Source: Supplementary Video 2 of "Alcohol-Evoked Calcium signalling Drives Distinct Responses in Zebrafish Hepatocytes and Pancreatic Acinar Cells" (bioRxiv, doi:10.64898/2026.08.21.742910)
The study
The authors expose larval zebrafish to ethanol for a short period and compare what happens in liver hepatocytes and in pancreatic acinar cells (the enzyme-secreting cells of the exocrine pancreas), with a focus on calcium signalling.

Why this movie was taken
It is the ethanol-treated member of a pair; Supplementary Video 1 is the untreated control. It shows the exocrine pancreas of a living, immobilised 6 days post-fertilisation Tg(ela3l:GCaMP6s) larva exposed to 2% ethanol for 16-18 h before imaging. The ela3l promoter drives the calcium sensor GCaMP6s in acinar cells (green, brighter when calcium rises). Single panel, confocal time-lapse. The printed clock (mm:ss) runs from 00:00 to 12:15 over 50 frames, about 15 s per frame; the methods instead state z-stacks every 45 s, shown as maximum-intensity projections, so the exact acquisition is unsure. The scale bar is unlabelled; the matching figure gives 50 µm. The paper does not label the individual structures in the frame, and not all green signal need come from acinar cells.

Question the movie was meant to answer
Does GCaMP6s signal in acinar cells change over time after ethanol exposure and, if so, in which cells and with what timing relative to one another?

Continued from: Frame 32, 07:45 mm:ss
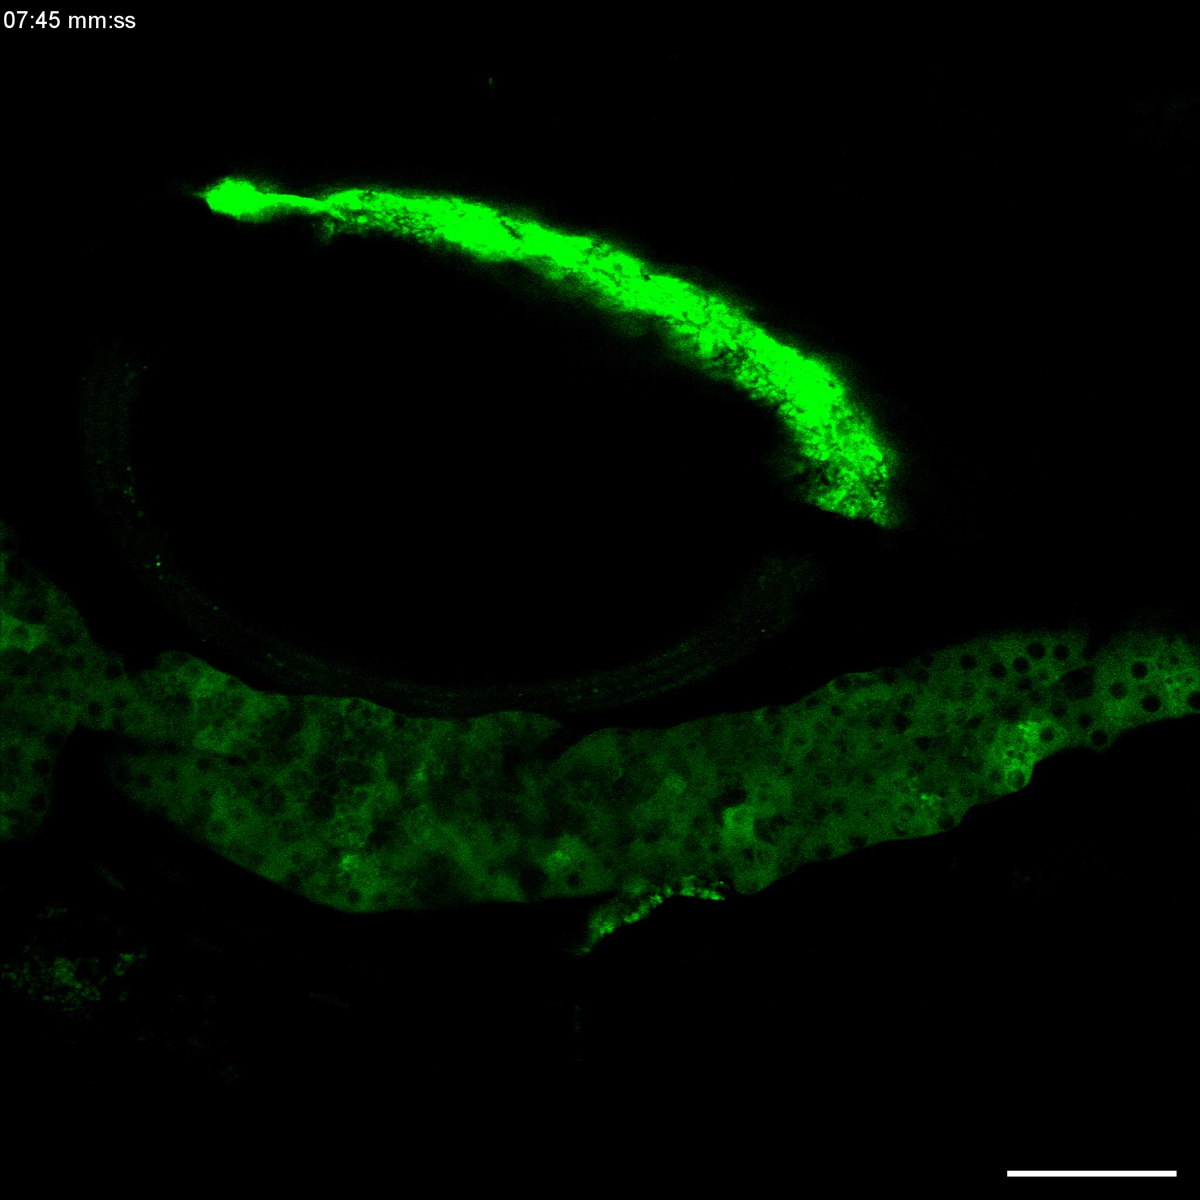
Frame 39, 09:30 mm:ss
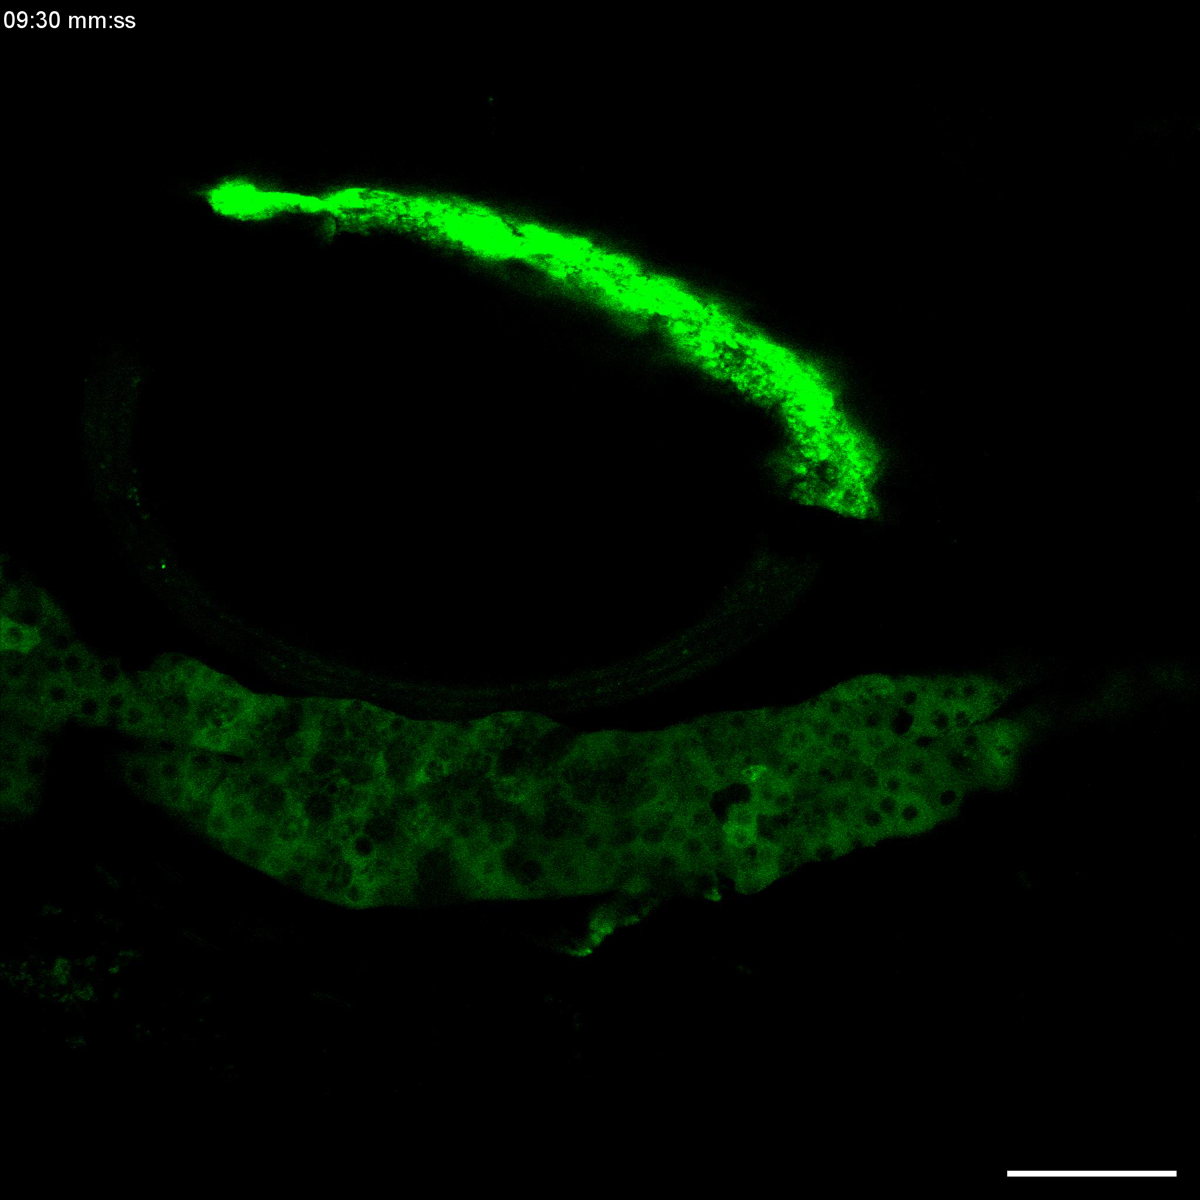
Acinar cells are still firing briefly and locally, but the tissue is now moving through the focal plane, so fewer changes can be read as calcium. The outer-margin group's flare narrows by 08:00 to one cell ringing its nucleus and is weak by 08:15, so recovery there takes about two frames, probably through SERCA and plasma-membrane pumps. At 08:15 a band about 30 µm long, long enough to include several cells, lights for one frame among granule-packed cells on the far side of the dark gap from that group; neighbours in one acinus responding together could give this shape, but the sampling shows no direction of spread. Small bright patches then appear at 08:30 nearer the cavity and beside the dark gap; another group flares at 09:15 and has faded by 09:30, when a cell beside the gap is bright. These separate flares still show no wave crossing the tissue.

The far end of the pancreas thins from 09:00 and is almost gone by 09:30 as the cleft opens, which fits tissue leaving the plane, perhaps pushed by gut movement, rather than cell death or calcium loss. The beaded strand also fades and returns, consistent with focus. I therefore cannot tell whether the margin group has stopped firing.

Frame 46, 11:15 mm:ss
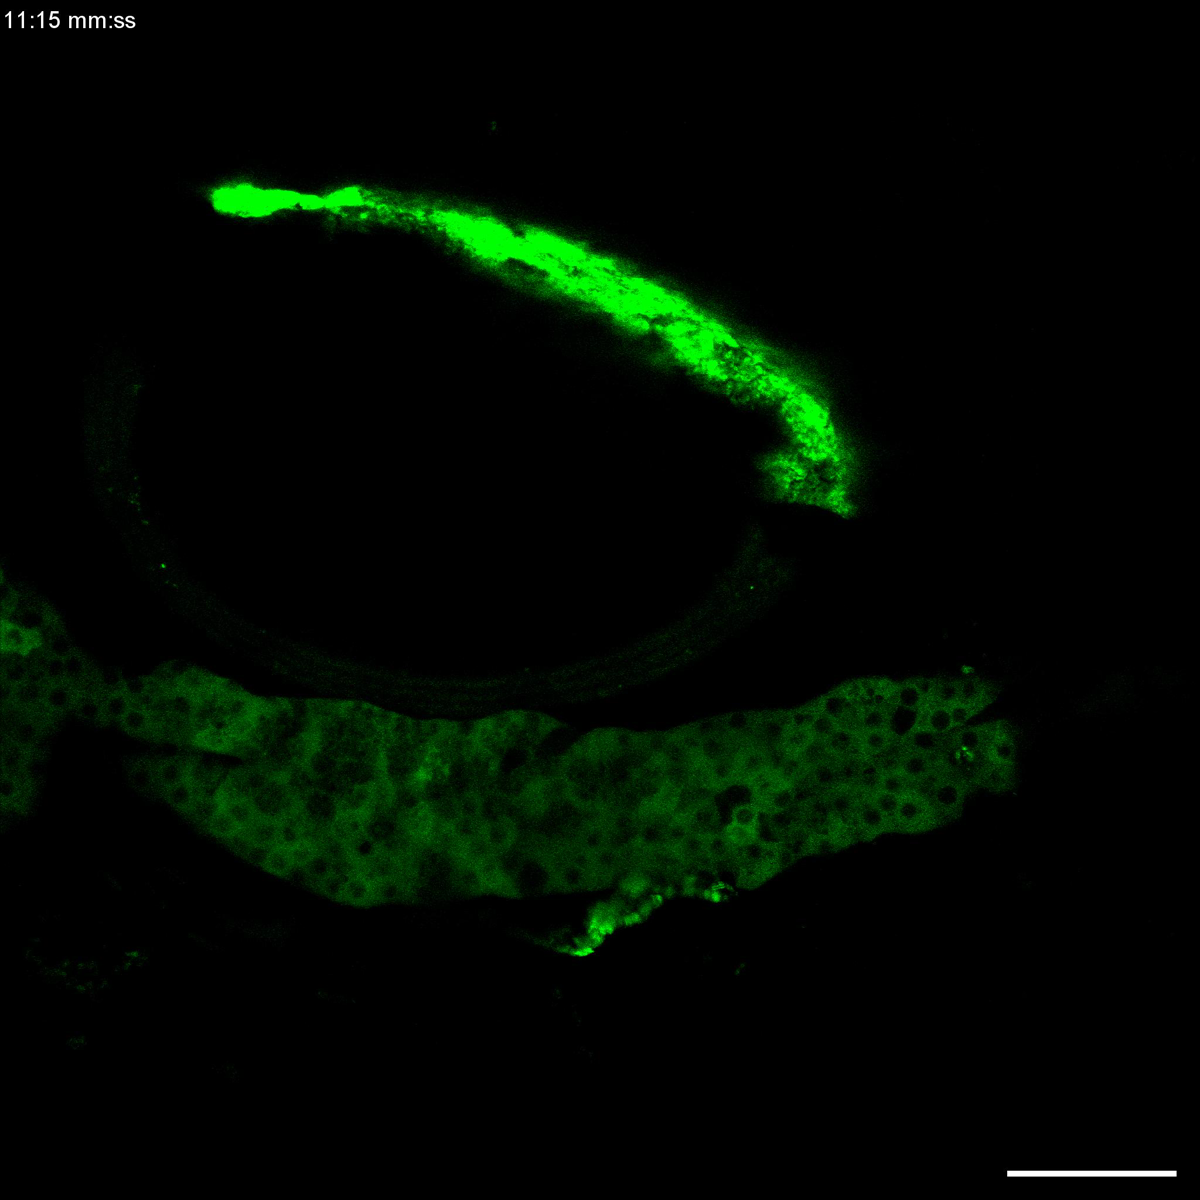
Acinar cells have become quieter in the plane now being sampled: signal is more even across the tissue, clear rises are down to about one per frame or none, and no group flares as strongly as the outer-margin patch did earlier. One brief exception is a granule-packed group facing the swim bladder, which brightens for a single frame at 10:15. Beside the dark gap, the patch raised at 09:30 has subsided, consistent with calcium clearance. The cell ringing its nucleus there is different: its signal has stayed raised and nearly flat since before 08:00, which suggests more sensor or sustained calcium rather than a new rise. The cell at the cut-off edge of the tissue is also steadily, modestly bright.

Near the far cleft, puncta that emerge around 09:45-10:00 form, by 10:15, an arc of bright granules around a dark core, in a round body about 8-10 µm across. It weakens by 11:15 without neighbouring cells changing. That structure argues against apical acinar calcium release; a non-acinar cell or autofluorescent granular material is more likely. The beaded strand outside the margin also surges at 09:45 and again at 10:15, each within one frame, probably for a similar reason.

The swim-bladder arc and granule texture also changed gradually, so continuing drift may hide active cells; I would not conclude that stores are exhausted. No synchronous rise or wave appears.

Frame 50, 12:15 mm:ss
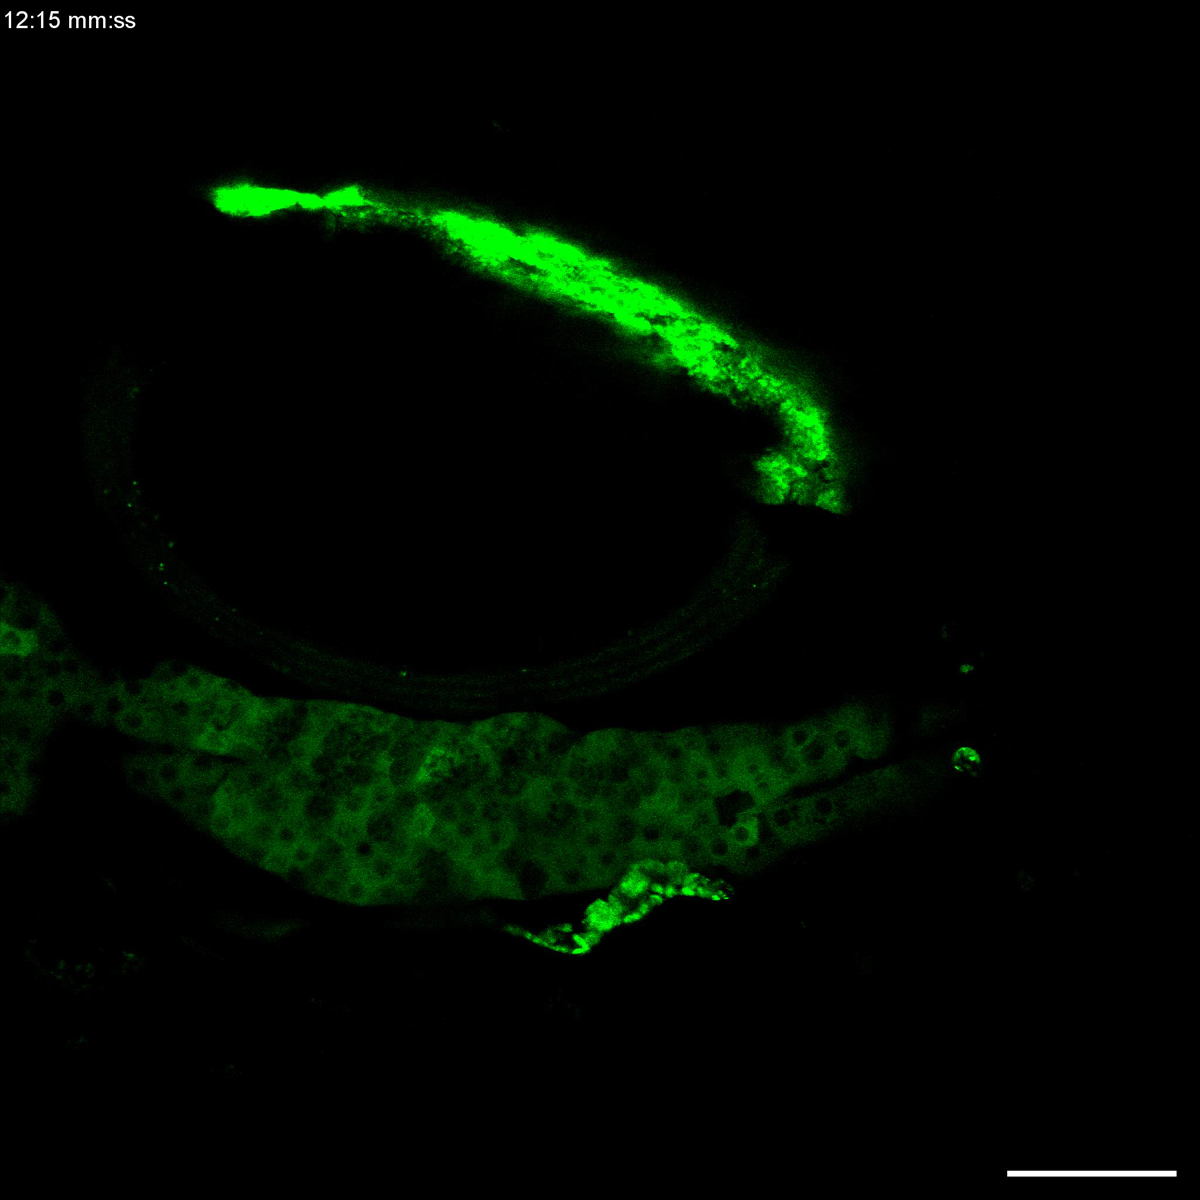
Acinar cells stay mostly quiet in this plane, apart from two small sites. Beside the dark gap, the long-lasting ringed cell is still visible at 12:15 but weaker than before 11:30, with a second small ring next to it at 11:45-12:00. Because its signal stood nearly level for minutes, more sensor or sustained calcium fits better than a fresh spike. Nearer the swim bladder, a granule-packed patch brightens at 12:00 and is lower by 12:15, probably one last brief calcium rise, although the plane is shifting. The cell at the cut-off edge stays modestly bright without clear spikes.

The round granular body near the far cleft almost disappears at 11:30, returns sharply at 11:45 and stays bright as the acinar tissue around it fades from the plane. Its jump without any matching change in neighbouring cells fits focus better than calcium, and supports a non-acinar cell or autofluorescent material. The cleft reopens as at 09:30, again fitting movement rather than cell loss.

Over the whole movie, ethanol-exposed acinar cells showed local, asynchronous, often repeated calcium rises, most frequent before about 07:00, with no tissue-wide wave. Whether ethanol caused them requires the control.

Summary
Acinar cells make, store and secrete digestive proenzymes. In acinar cells generally, secretagogues trigger IP3-driven calcium release from the ER; pumps clear it and gap junctions can couple neighbours. Here, GCaMP6s reports many local, unsynchronised calcium rises after 16-18 h in ethanol. At 00:00 scattered cells and clusters stand out, including a granule-packed cell facing the probable swim bladder; it dims within a frame and brightens again near 01:15 and 02:45-03:00. An outer-margin group is bright early, at 01:00-01:30 and 02:30, peaks at 03:00-03:45 and 05:00-05:30, rises weakly at 06:45, then flares at 07:45 and weakens by 08:15. This repetition implies that its cells can clear calcium and fire again. Rises elsewhere mostly last a single frame, some a minute or more, and no wave crosses the tissue. From about 07:00 rises become sparse, first in tissue that stays in view, while granule texture declines; from 09:00 the far end leaves the plane. The typical tissue signal falls by about 40% up to 07:00 and then levels off. Bleaching and drift can explain that loss and may hide late activity.

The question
Largely answered. GCaMP6s signal does change over time in single acinar cells and small groups, chiefly at the outer margin, beside the dark gap and among granule-packed cells. Their rises are out of step; the best evidence is 00:00-06:45, when several separate cells or groups flare in nearly every frame. In tissue that stays in view throughout, there are about five clear rises per frame before 07:00 and fewer than one after 09:45. Neighbours sometimes brighten together, as near the notch at 03:15-04:15, but drift weakens the case for coupling. In the untreated control movie, one larva sampled every 24 s, bright and dim patches stay almost fixed and the same criterion finds nearly no rises until the tissue has greatly dimmed near the end. The control also drifts and fades, so those effects alone do not produce the flicker. The pair therefore supports more acinar calcium activity after ethanol, but one larva each cannot establish an effect, and about half of unstimulated cells in mouse pancreas slices oscillate spontaneously [PMC9165796]. Sparse sampling leaves spike duration and frequency uncertain.

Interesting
1. The outer-margin group fires repeatedly while nearby cells stay dimmer. Acinar cells are not electrically excitable, but pancreatic nerves can drive them [PMC6046068], and ethanol alone evokes oscillations in isolated mouse acinar cells [PMC2777139]. Local innervation or a more sensitive acinus could explain the group. Repetition is fairly certain, its cause is not. Faster volumetric imaging, with muscarinic or gap-junction blockers, could separate nerve input from coupling.

2. Granule-like spheres, about 2 µm across, persist through early rises, then much of the cytoplasm looks smooth from about 07:00. Calcium rises may occur without bulk secretion; the later loss is most likely focal drift, though slow degranulation remains possible. Similar spheres occur in control cells, so they need not be ethanol-induced vacuoles. Confidence is low. A zymogen-granule or exocytosis reporter with drift-corrected stacks would test it.

3. A beaded structure outside the pancreatic margin and a round body of 8-10 µm with granules around a dark core jump in brightness between frames without matching acinar changes. They could be pigment cells, immune cells or autofluorescent debris; I am fairly confident they are not typical acinar tissue. The control also has isolated bright round bodies outside the pancreas. Spectral imaging of non-transgenic siblings and macrophage or neutrophil reporters could identify them.

